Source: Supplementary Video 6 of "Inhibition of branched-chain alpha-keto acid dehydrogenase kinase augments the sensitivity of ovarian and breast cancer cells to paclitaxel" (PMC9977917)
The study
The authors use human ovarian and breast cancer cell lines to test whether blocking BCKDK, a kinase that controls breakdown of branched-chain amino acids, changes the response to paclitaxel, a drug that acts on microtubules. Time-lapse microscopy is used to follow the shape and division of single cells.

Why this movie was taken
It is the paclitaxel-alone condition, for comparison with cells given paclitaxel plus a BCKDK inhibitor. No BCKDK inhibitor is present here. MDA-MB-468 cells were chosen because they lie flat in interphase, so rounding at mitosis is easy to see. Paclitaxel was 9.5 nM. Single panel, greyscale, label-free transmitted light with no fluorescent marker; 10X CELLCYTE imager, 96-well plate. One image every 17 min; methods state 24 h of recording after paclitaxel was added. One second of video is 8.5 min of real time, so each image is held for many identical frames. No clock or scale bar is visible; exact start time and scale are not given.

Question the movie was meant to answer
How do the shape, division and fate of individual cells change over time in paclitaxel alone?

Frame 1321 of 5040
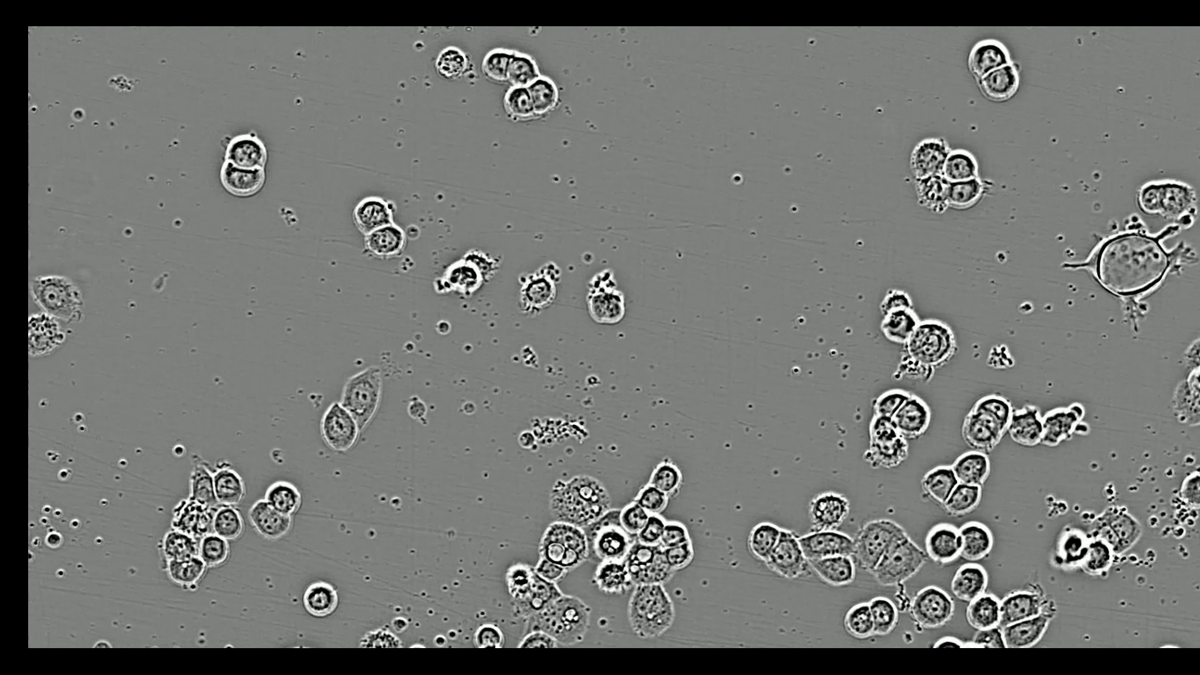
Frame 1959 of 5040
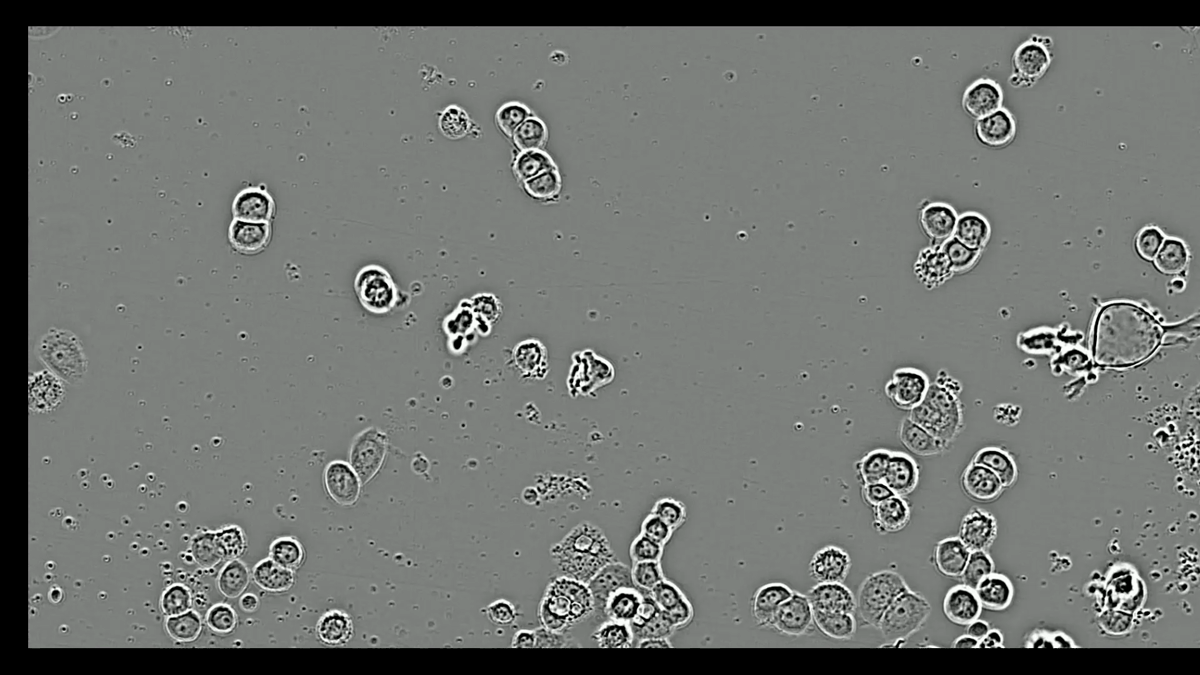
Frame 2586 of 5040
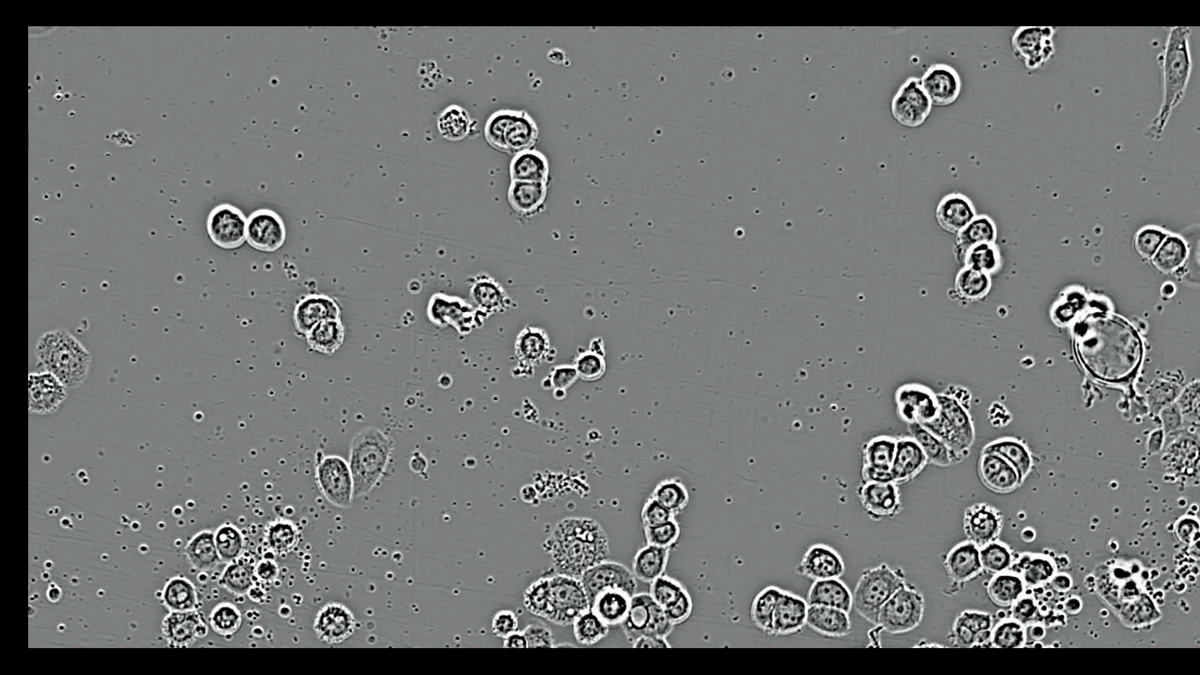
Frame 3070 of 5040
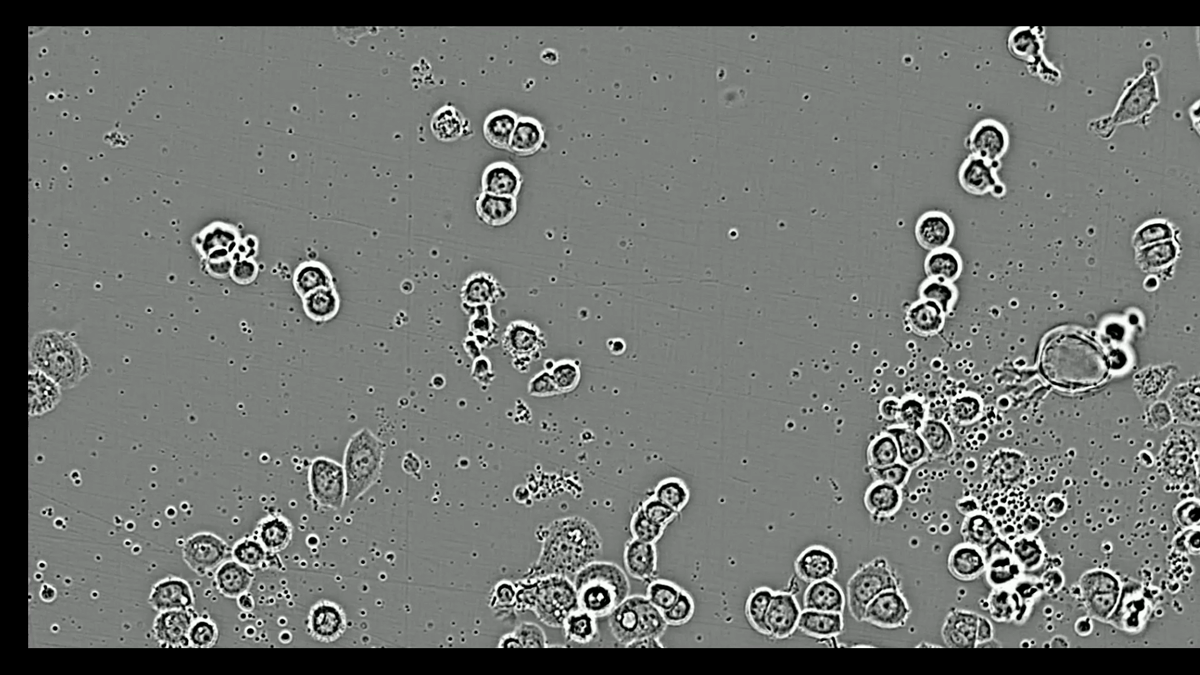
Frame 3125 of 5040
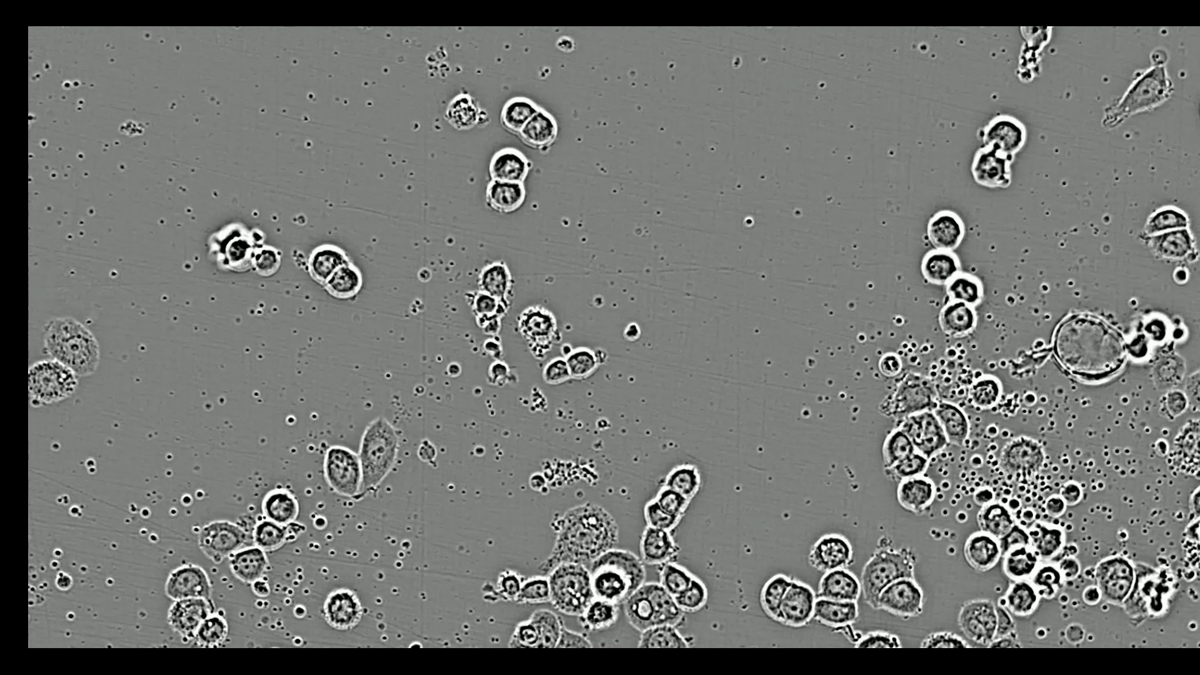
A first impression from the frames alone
A cell that blebbed for about 8 h is apparently replaced by low-refractility cells that stay attached and elongate. Seen: a smooth round cell becomes knobbly by about frame 1321 and stays bright and lobed until about 2990. It is then replaced by a chain of less refractile bodies (3070-3191). These flatten by about 3417-3845, persist, and at 4929-4984 one is a long tapered spindle. The notes first read this group as apoptotic break-up. Inference: hours of blebbing were probably not terminal here. The blebbing may have been a prolonged abnormal mitosis ending in small daughters, or recovery from early apoptosis (anastasis-like). Caveat: this group touches the neighbouring blebbing cell near 2421, so identities could have been swapped.

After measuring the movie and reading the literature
Some cells bubbling for hours yielded small cells
In paclitaxel, 4 of 10 breast cancer cells I could follow through at least 5 hours of violent surface bubbling turned into separate small cells rather than breaking up, but the spindle cell in the original note came from a neighbour that did not bubble.

First, the limits. No DNA, spindle or caspase label exists and no drug-free movie is supplied, so the cause cannot be tested here. What can be tested is who became what.

The movie is 84 images, 17 min apart. The group in the finding contains four cells. The bright cell, A, starts round with a plate-like bar, blebs steadily for about 10.8 h, and near frame 3031 becomes a chain of about four bodies. The largest settles and stays flat to the end; another becomes debris. So the core observation is right. Two details are wrong: the upper flat oval is a dull neighbour already touching A before the sustained blebbing, and the late spindle is a second dull neighbour that did not bleb strongly.

The other blebbing cell, C, shows the sequence more clearly. It is smooth and round for about 2 h, blebs for 7.7 h, and becomes two unequal bodies that attach. The larger elongates and ruffles, then breaks up after about 9 h; the smaller ends as a smooth sphere.

I then looked for cases against this. Of 10 cells I could follow individually through at least 5 h of blebbing, 7 here and 3 in MOESM9 (paclitaxel plus DCBC), 4 became discrete small cells, and in 3 of those the products were followed for over 5 h. One dispersed into debris, one remained lobed fragments while followed, three were still lobed at the end and one was ambiguous. The cells were chosen by eye, so this is not a rate. The clearest repeat is in MOESM9: at least 9.3 h of lobing, then three neat adherent cells for 5.7 h. A brightness measure did not separate blebbing from smooth cells, so timings rest on the images.

For the four that resolved, the best reading, an inference, is a prolonged paclitaxel-disturbed mitosis with violent blebbing, ending in unequal or multi-daughter cleavage. Slow fragmentation with adhering cytoplasts is the main rival; recovery from apoptosis is possible but has no caspase evidence.

The paper's text says paclitaxel cells stay round, while its Fig. S7A plots about 10% dividing, 11% reversing cytokinesis and 19% lysing. Lysis is unconfirmed by its own legend and final in fate map S17 (combined maps). The passages I read do not describe blebbing that resolves. Multipolar division in low paclitaxel with later death of progeny is known (PMC10602348). What I did not find, in a limited search, is the long blebbing phase before it.

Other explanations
1. Identity swap. Correct for the spindle (B) and upper oval (A'); rejected for A and C, which stay separable.

2. Slow apoptotic fragmentation, the flat bodies being adhering fragments or cytoplasts. About 25%. For: 6 of 10 did not clearly resolve, one dispersed, A sheds debris, one patch is featureless. Against: three uniform textured cells in MOESM9, and C's ruffling product lasting about 9 h. Overt lysis in MOESM14 disperses a cell in about 1.9 h.

3. Recovery from executed apoptosis (anastasis). About 10%. For: prolonged blebbing, then attachment. Against: multiple products, a plate first in A, drug still present. Caspase activity is untested.

4. Optical or processing artefact. Under 2%: neighbour B in the same images keeps its look.

The remaining few per cent is other causes.

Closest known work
PMC10602348 (opened, passages) is nearest: low-dose paclitaxel and other microtubule drugs give multipolar divisions with 2 or 3+ daughters; 75% or more of the daughters of sustained multipolar divisions died within 72 h. Same: abnormal multi-daughter exit, progeny that later fail. Left as new: 7.7-10.8 h of apoptosis-like blebbing before the split; my search for 'bleb' there returned no such passage.

PMC3382600 (opened, passages): label-free multi-daughter and unequal divisions under confinement, some viable. Differs: no drug, no blebbing passage found.

PMC3103588 (opened, passages): MDA-MB-468 arrested by 50 nM Taxol divide after added lysophosphatidate. Differs: added lipid, no blebbing passage.

PMC6170572, PMC5655817 (abstracts only): anastasis; differs because no caspase evidence exists here.

PMC4868679, PMC5997697 (abstracts only): death in mitosis versus slippage.

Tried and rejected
The spindle and upper oval as products of the blebbing cell (they are B and A'). A swap between A and C at their contact near frame 2431 (they separate on their own sides at im39-41). Halo brightness as a blebbing detector (ranges overlap). A check values from im48 on (scaling error). A general claim that long blebbing is not terminal: narrowed, because only 4 of 10 resolved and one dispersed. A rate for the population: not given, because the cells were chosen by eye.

